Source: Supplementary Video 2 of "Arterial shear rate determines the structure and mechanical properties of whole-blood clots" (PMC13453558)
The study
The authors perfuse recalcified, citrated whole blood from healthy human donors through a microfluidic channel (500 µm wide, 70 µm high) over a glass spot coated with collagen I and tissue factor. They film clotting by confocal microscopy and later measure local clot stiffness by microindentation.

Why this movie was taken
It looks at von Willebrand factor (VWF), a blood protein sensitive to shear, in experiments with blood from one donor. The signal (cyan) is a fluorescently labelled (AF594) antibody against VWF; platelets and fibrin are not shown as separate colours. Three panels, left to right: initial wall shear rates of 300, 1000 and 3500 per second. In the paper, perfusion lasts 10 min and z-stacks are taken every 16 s; no clock is printed, so the exact time span and interval of this movie, and whether its frames are projections, are unsure. The flow direction is not marked. Scale bars 100 µm.

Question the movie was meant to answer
Where and when does VWF signal appear on the coated surface, what form does it take, and does this depend on shear rate?

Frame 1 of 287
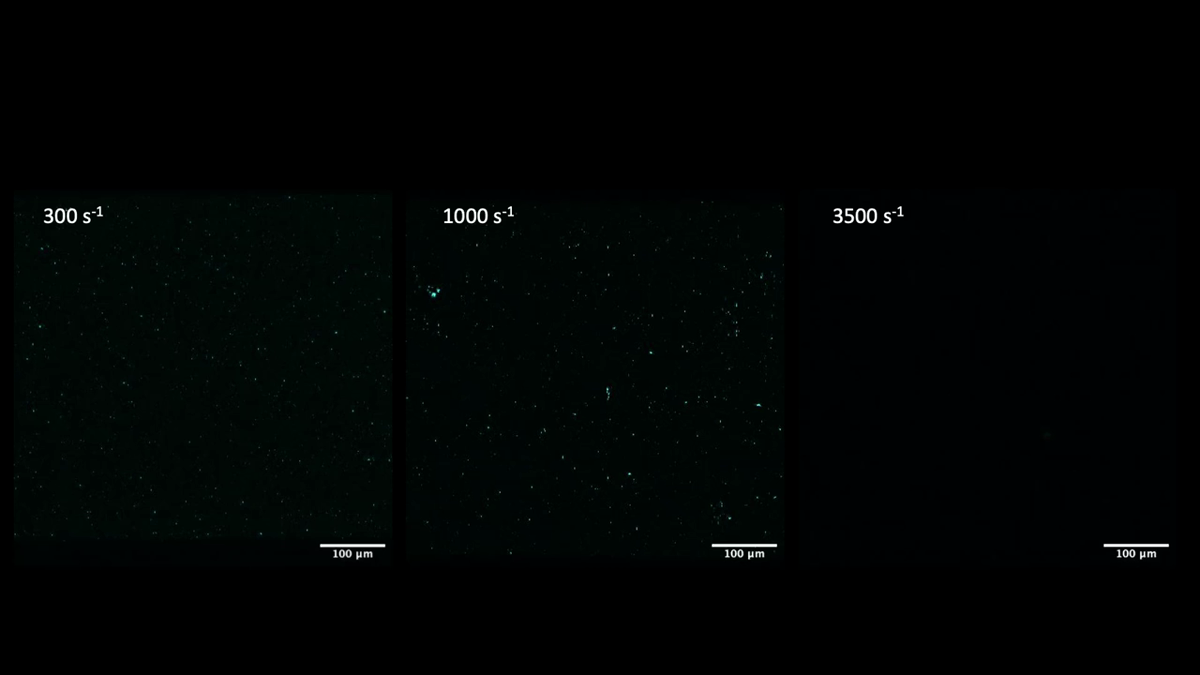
Human blood is about to meet a surface that mimics an injured artery wall. Collagen I offers binding sites for VWF and platelets, while tissue factor with restored calcium starts the coagulation cascade that yields thrombin and fibrin. VWF circulates as long multimers, mostly coiled. From other work, it binds collagen largely through its A3 domain, and strong shear can stretch it and expose A1 domains that catch platelet GPIbα, slowing platelets too fast for integrins to hold. Activated platelets also release VWF from α-granules, and fibrin can bind it. The antibody reports where VWF accumulates, whatever its source, and the three shear rates test whether flow governs that accumulation.

At this point VWF has not built any network or aggregate. At 300 and 1000 s⁻¹ it appears as scattered puncta a few micrometres across or less, with a few brighter clusters at 1000 s⁻¹; these are probably small surface-bound deposits or VWF on single adherent platelets, though antibody clumps would look similar. At 3500 s⁻¹ the surface is essentially bare apart from one very faint spot. That cannot yet be read as a shear effect, since the recordings may start at different moments after blood arrival or differ in focus or display settings.

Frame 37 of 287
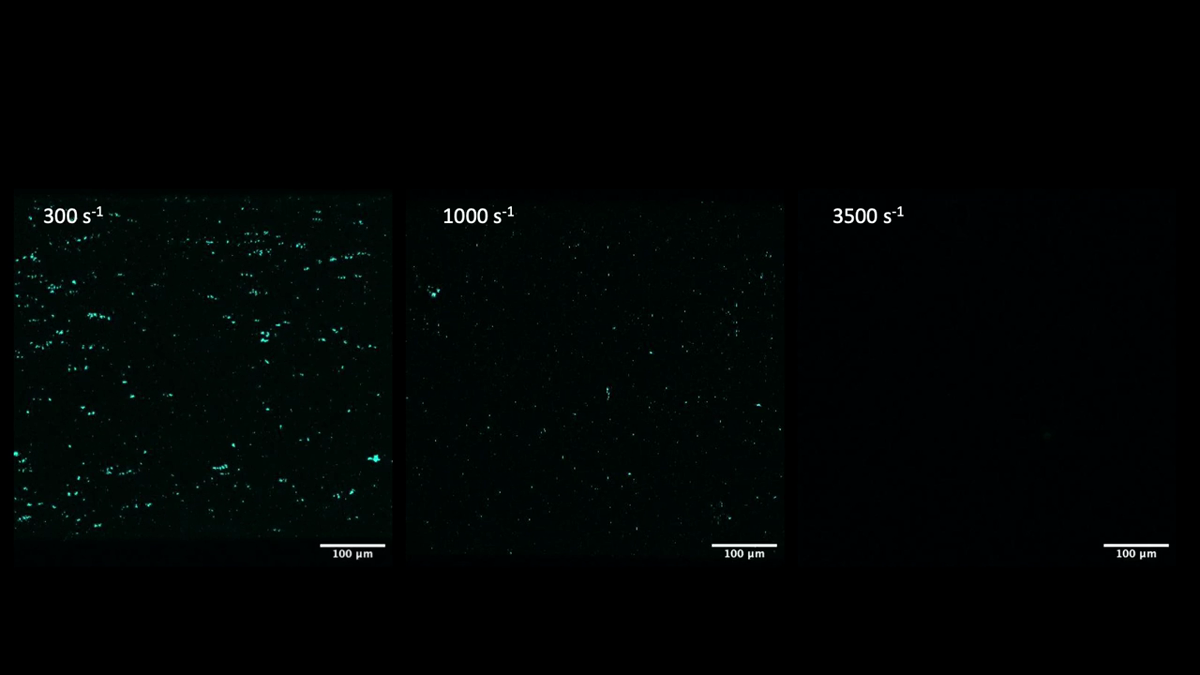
At 300 s⁻¹ the surface has begun to hold and accumulate VWF. The first faint puncta mostly came and went; then brighter deposits appeared that stay put, gain signal and acquire neighbours, at a nearly steady pace after a slow start. Many deposits form short beaded rows sharing one axis, probably the flow direction. Each bead is roughly platelet-sized, so one likely reading is platelets sticking one behind another, carrying bound VWF or releasing it from α-granules. VWF strands or aligned collagen fibres could produce similar rows. Shear this low is not expected to unfold much free VWF, so capture by collagen or supply from activated platelets seems more plausible.

At 1000 s⁻¹ even the faintest puncta, the kind that come and go at 300 s⁻¹, are entirely unchanged, and so is the nearly blank 3500 s⁻¹ surface. Live blood flow would not leave every speck fixed, so both panels are almost certainly held first images. Their stillness says nothing about VWF recruitment, and no shear comparison is possible yet.

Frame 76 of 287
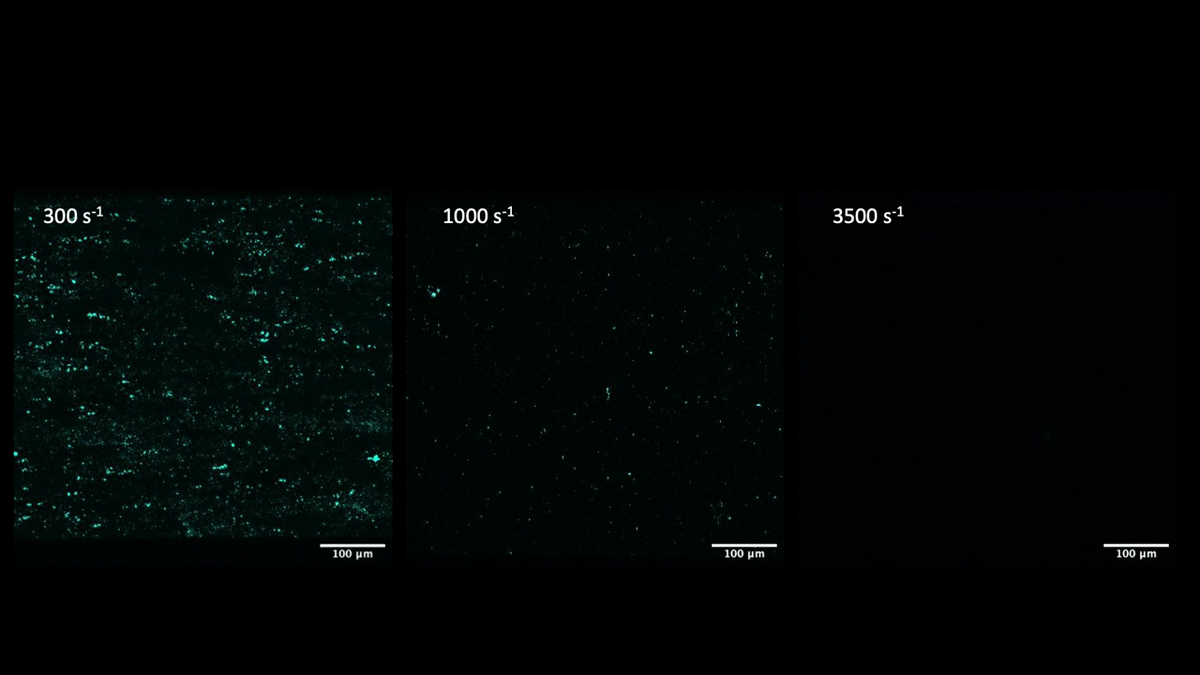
At 300 s⁻¹ VWF accumulation enters a second phase. Instead of simply enlarging the early deposits, the surface gains a much finer, dimmer population of VWF puncta. These arise in separate patches, spread rapidly between and around the beaded rows, then change little late in the interval. The bright deposits meanwhile stay in place with only modest change, so they are firmly anchored and the new signal is not made of their fragments.

The patches form bands along the same axis as the rows, which fits material being laid down along the flow. One plausible cause is thrombin: it would drive platelets to secrete α-granule VWF and make fibrin that holds VWF in a fine mesh. Plasma VWF captured on collagen or on newly adhered platelets could look alike, and this label cannot separate them.

VWF at 1000 and 3500 s⁻¹ shows no change; with those panels possibly held or not yet started, the shear comparison remains open.

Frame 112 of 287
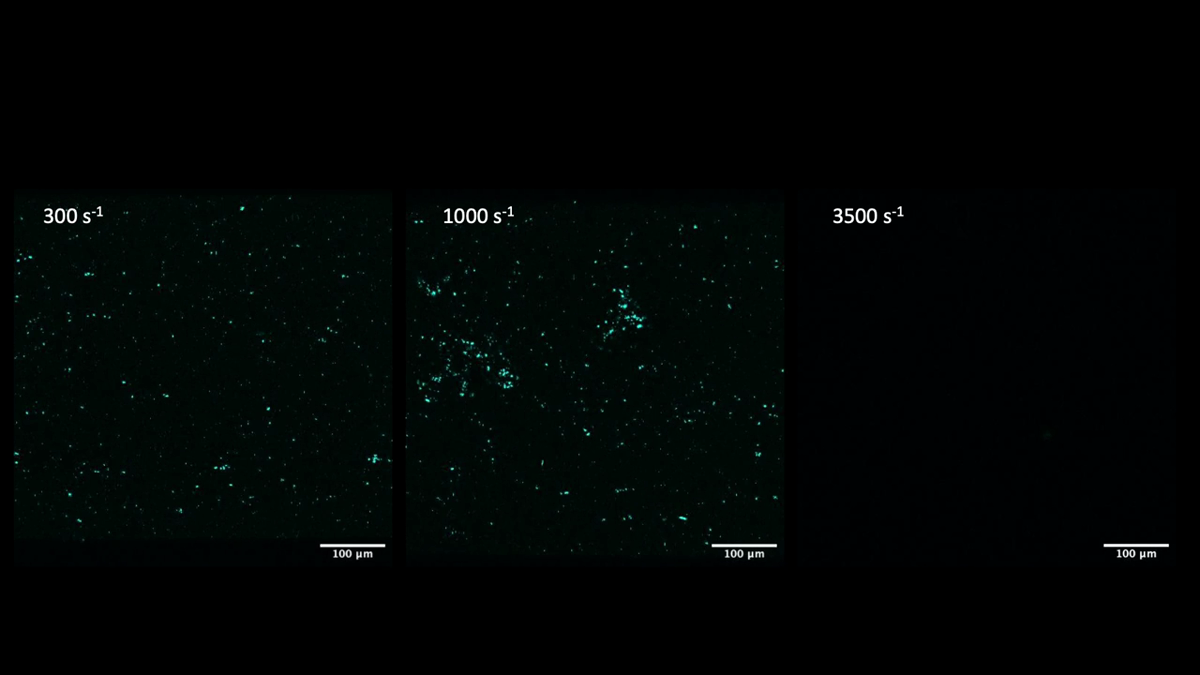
At 1000 s⁻¹, VWF now accumulates in local clusters of bright beads. One appears first and broadens, then a second arises separately, while the surface between them gains mostly scattered puncta. New beads settle beside existing ones, so capture is probably cooperative: a few adherent platelets could hold VWF whose A1 domains catch passing platelets, and activated platelets could add α-granule VWF. A patch of denser collagen would also focus binding. Unlike the beaded rows at 300 s⁻¹, these clusters are irregular, with no clear common axis.

At 300 s⁻¹ the sudden loss of VWF is almost certainly a replay of the recording, not clot detachment: deposits vanish together across the field, then re-form at the same sites. The 1000 s⁻¹ recording starts at that same moment. If both recordings now run together, VWF clusters sooner at 1000 s⁻¹, though blood arrival may not be matched. VWF at 3500 s⁻¹ remains unchanged, probably still held.

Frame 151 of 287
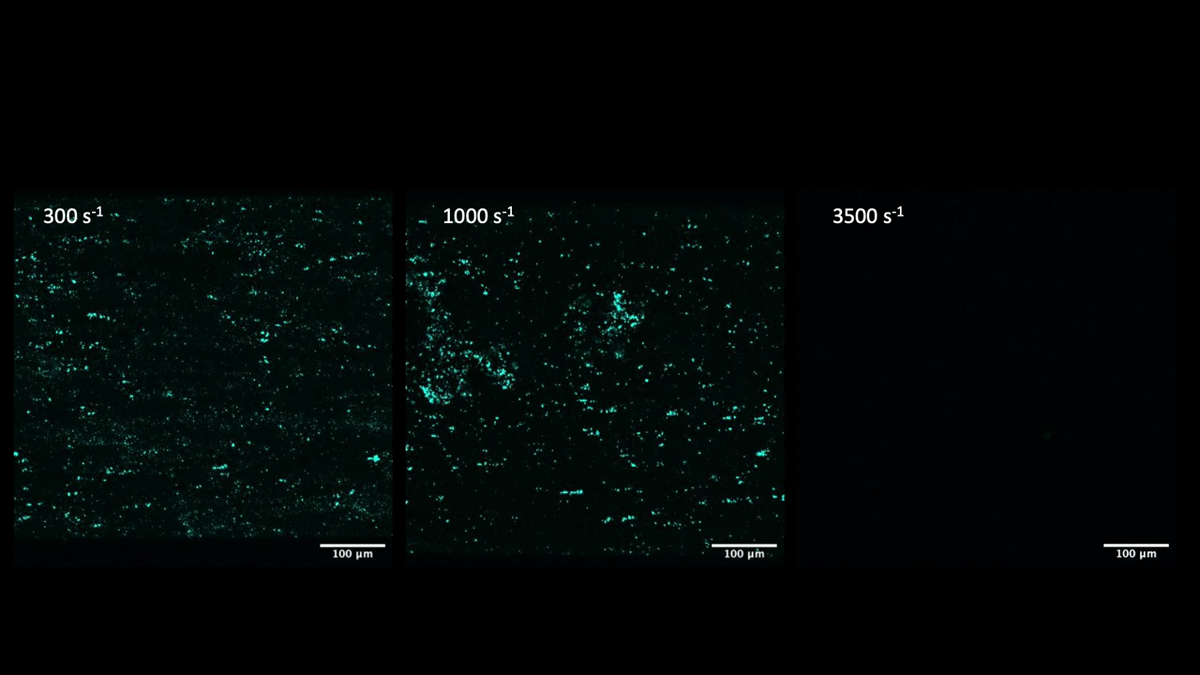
At 1000 s⁻¹, VWF accumulation is now dominated by growth of existing clusters. The large cluster fills in and extends across the flow axis until it joins a smaller neighbour, while the second brightens and gains a diffuse fringe. The patch spreads quickly at first, then mainly gains signal within its outline, which suggests capture favours sites already holding VWF and probably platelets. Beads trace its curved margins around dimmer interiors. Unlabelled platelet aggregates with VWF mainly on their outer surface could look like this, but so could limited antibody penetration or the focal plane chosen.

Away from the clusters, beads multiply and form short rows along the same axis as at 300 s⁻¹, so flow-aligned deposition also operates here, alongside the irregular clusters noted earlier.

At 300 s⁻¹ VWF repeats its course, rows first and then a late, rapid spread of fine puncta, which supports the replay reading rather than providing new evidence. No such fine population yet covers the surface at 1000 s⁻¹. VWF at 3500 s⁻¹ shows no change.

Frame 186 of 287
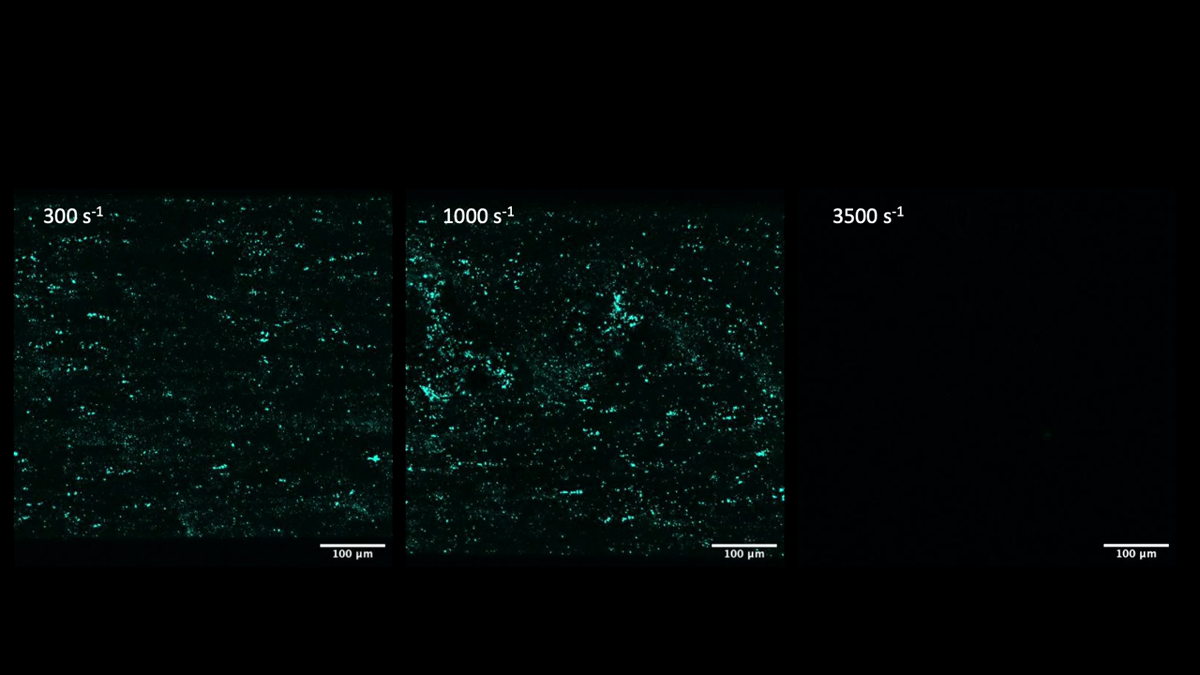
At 1000 s⁻¹, VWF now enters the fine-puncta phase seen earlier at 300 s⁻¹. A haze of small, dim puncta arises in the gap between the two clusters, thickens steadily, and is joined by an oblique band beyond the second cluster and by patches near the field's edges. The bright beads and clusters mostly hold their places with little growth, so this is new deposition rather than spreading of old material.

Coarse beads first and fine puncta later at both shear rates suggests a shared trigger, plausibly thrombin driving α-granule release and fibrin formation, though later plasma VWF capture remains possible. The pattern differs, however: the patches here are less strictly axis-aligned, and dark zones persist inside and beside the large cluster. Unlabelled aggregates may deflect flow and exclude VWF or antibody there, or simply rise out of focus.

VWF at 300 s⁻¹ changes little, consistent with its late plateau, and at 3500 s⁻¹ it remains unchanged.

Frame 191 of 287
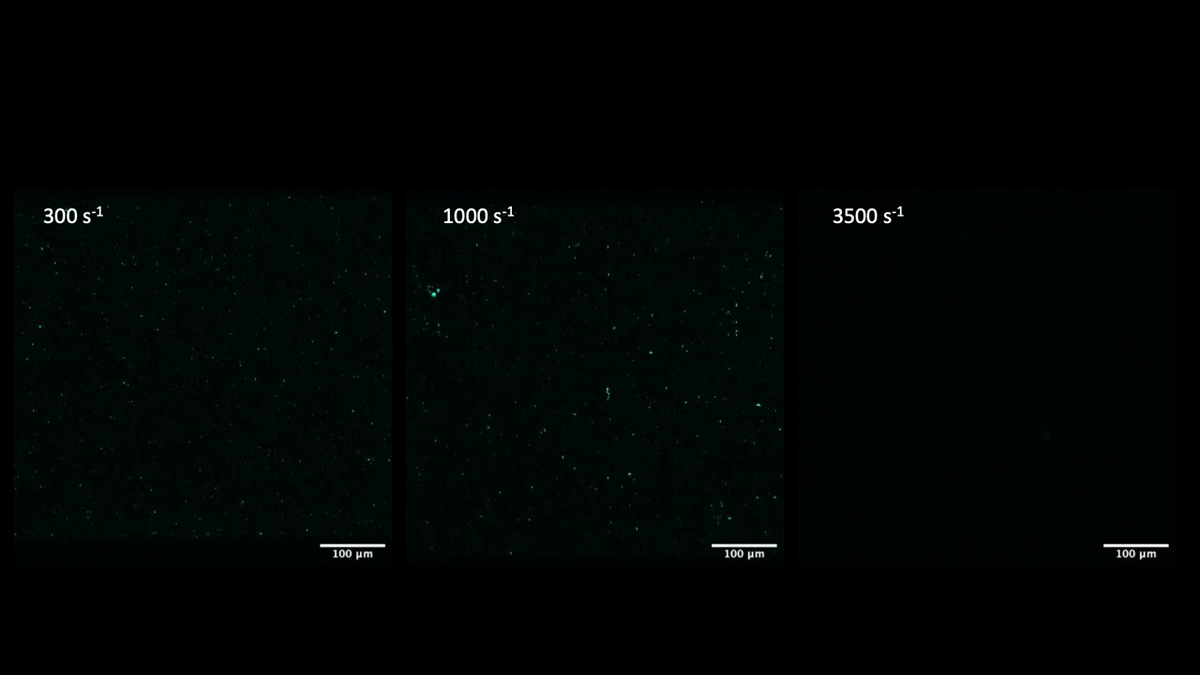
The clots did not shed their VWF here. Nearly all signal disappears at 300 and 1000 s⁻¹ together, leaving sparse puncta like those at the start, so the recordings have almost certainly restarted. Detachment would not be expected to clear two separate channels at once and restore their initial patterns. The end states are therefore what was just shown: at both shear rates VWF remained as coarse beads plus fine puncta, with large irregular clusters only at 1000 s⁻¹.

The reset does offer a useful comparison. At 1000 s⁻¹ a small bright group present at the outset lies where a bright part of the large cluster stood later, so an early deposit may have seeded further capture there, perhaps by holding the first platelets. A short early string elsewhere has no obvious bright successor, so early VWF alone does not determine where clusters grow.

VWF at 3500 s⁻¹ still shows no accumulation, and its recording may only now be starting.

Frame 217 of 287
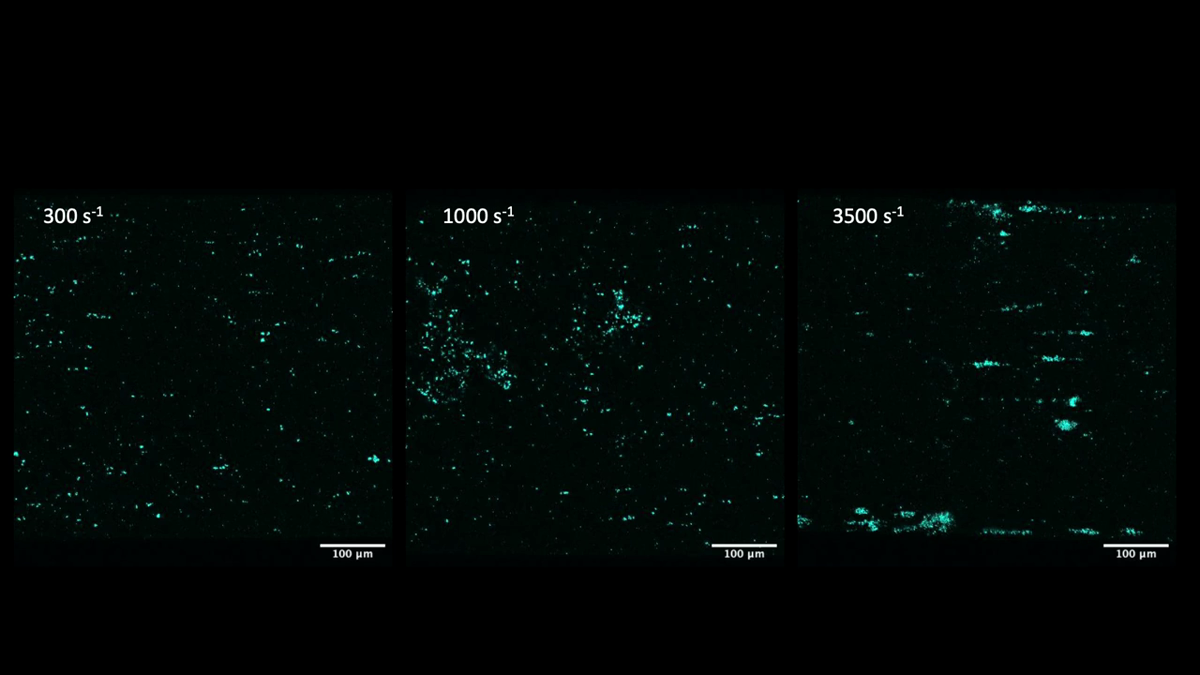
At 3500 s⁻¹, VWF now accumulates quickly as dense strands and compact masses, a form not seen at the lower shears. Its recording has evidently started. The opening image lacks even the faint diffuse signal that fills the channel at the lower shears; that signal appears together with the first puncta, probably as labelled blood arrives. Patches near the field's two long margins follow, then mid-field rows that thicken and brighten fastest late in the interval. The margins lie about 500 µm apart, so they are probably the channel's side walls, which supports reading the strand axis as the flow axis. Flow is slower beside walls, which may help the first deposits hold.

The surface between strands stays sparse, so capture seems self-reinforcing: tethered VWF probably stretches, exposes A1 and catches platelets and more VWF, while growing aggregates raise local shear. Aligned fibrin binding VWF, or α-granule release, could contribute.

VWF at 300 and 1000 s⁻¹ repeats its beads and looser clusters. The contrast in form favours shear dependence, but one field per shear and unmatched blood arrival leave it provisional.

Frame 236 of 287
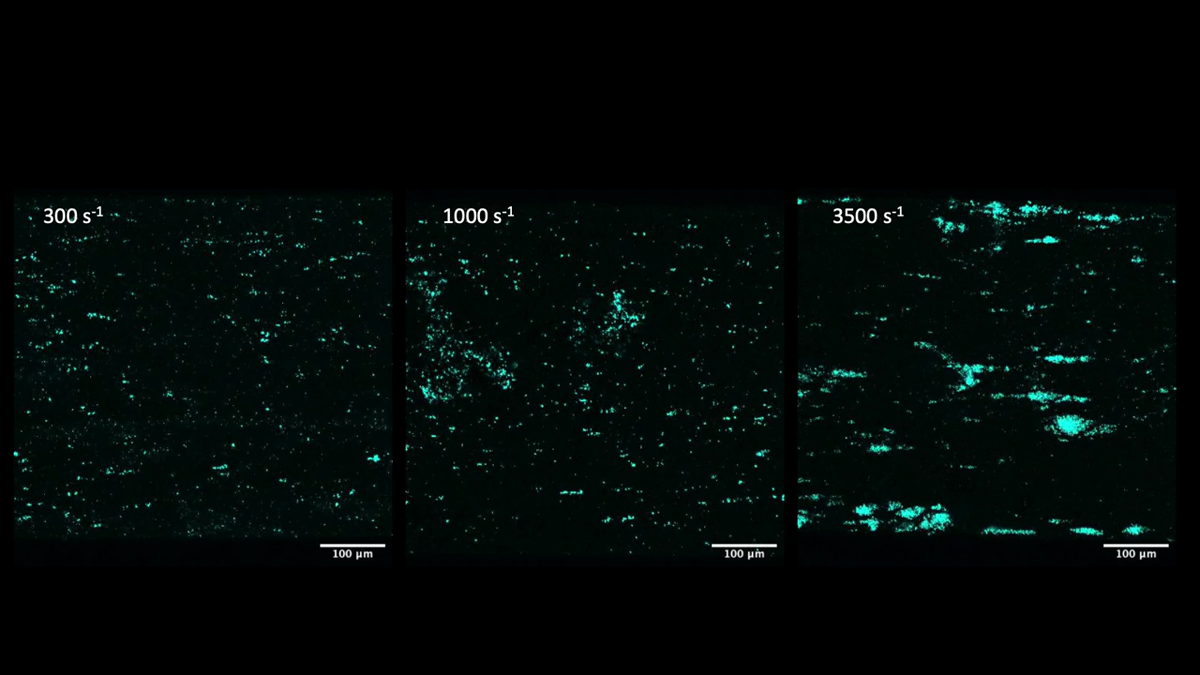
At 3500 s⁻¹, VWF-rich aggregates are both growing and giving way under flow. The oval mass enlarges more than threefold in place, wall-side masses and several strands thicken, and new rows appear, while most of the surface between them stays sparse. That continues the self-reinforcing capture proposed earlier.

Other aggregates are less secure. A compact mass above the oval one is lost early. Another, near one wall, slides about 65 µm along the strand axis in steps that shorten until it stops, then elongates where it has settled. A mid-field strand shifts the same way and condenses into a compact body, which later disappears from its site. Nearby, a loose branched deposit gathers into a bright junction on a tauter oblique strand. These shifts share one direction, probably downstream, so drag may be pulling on deformable VWF-platelet material, with weakly anchored pieces embolizing and others re-anchoring. Fibrin could be what secures the survivors; neither it nor platelets is visible here.

VWF at 300 s⁻¹ replays its rows and begins its fine-puncta phase, while the 1000 s⁻¹ clusters mostly hold, so loss and remodelling of large aggregates is so far seen only at the highest shear.

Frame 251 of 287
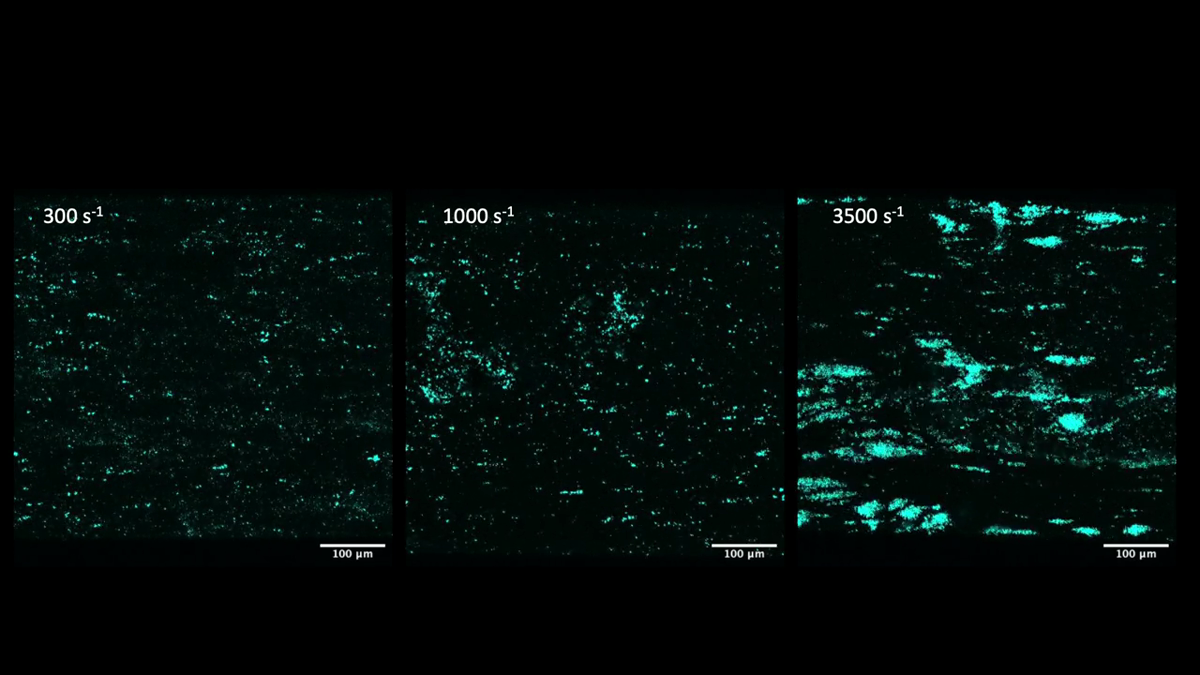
At 3500 s⁻¹, VWF accumulation now spreads from isolated aggregates into neighbouring surface. Mid-field strands thicken into spindles, new parallel rows arise beside them, and the oblique strand fills in toward its junction, which stays put. No further large loss is evident, so most survivors now resist the drag, perhaps because platelet contraction or fibrin secures them. The oval mass becomes more compact, which would fit contraction, though erosion or a focus change could also do this.

Late in the interval, fine, dim VWF puncta appear rapidly between the junction and the oval mass and beyond, the first such haze at this shear. It resembles the late phase at lower shears and may share the proposed thrombin-linked trigger. Some rows now curve around aggregates and one short strand tilts off-axis, suggesting that growing clots divert local flow and redirect deposition.

VWF at 300 s⁻¹ replays its fine-puncta spread; at 1000 s⁻¹ it changes little.

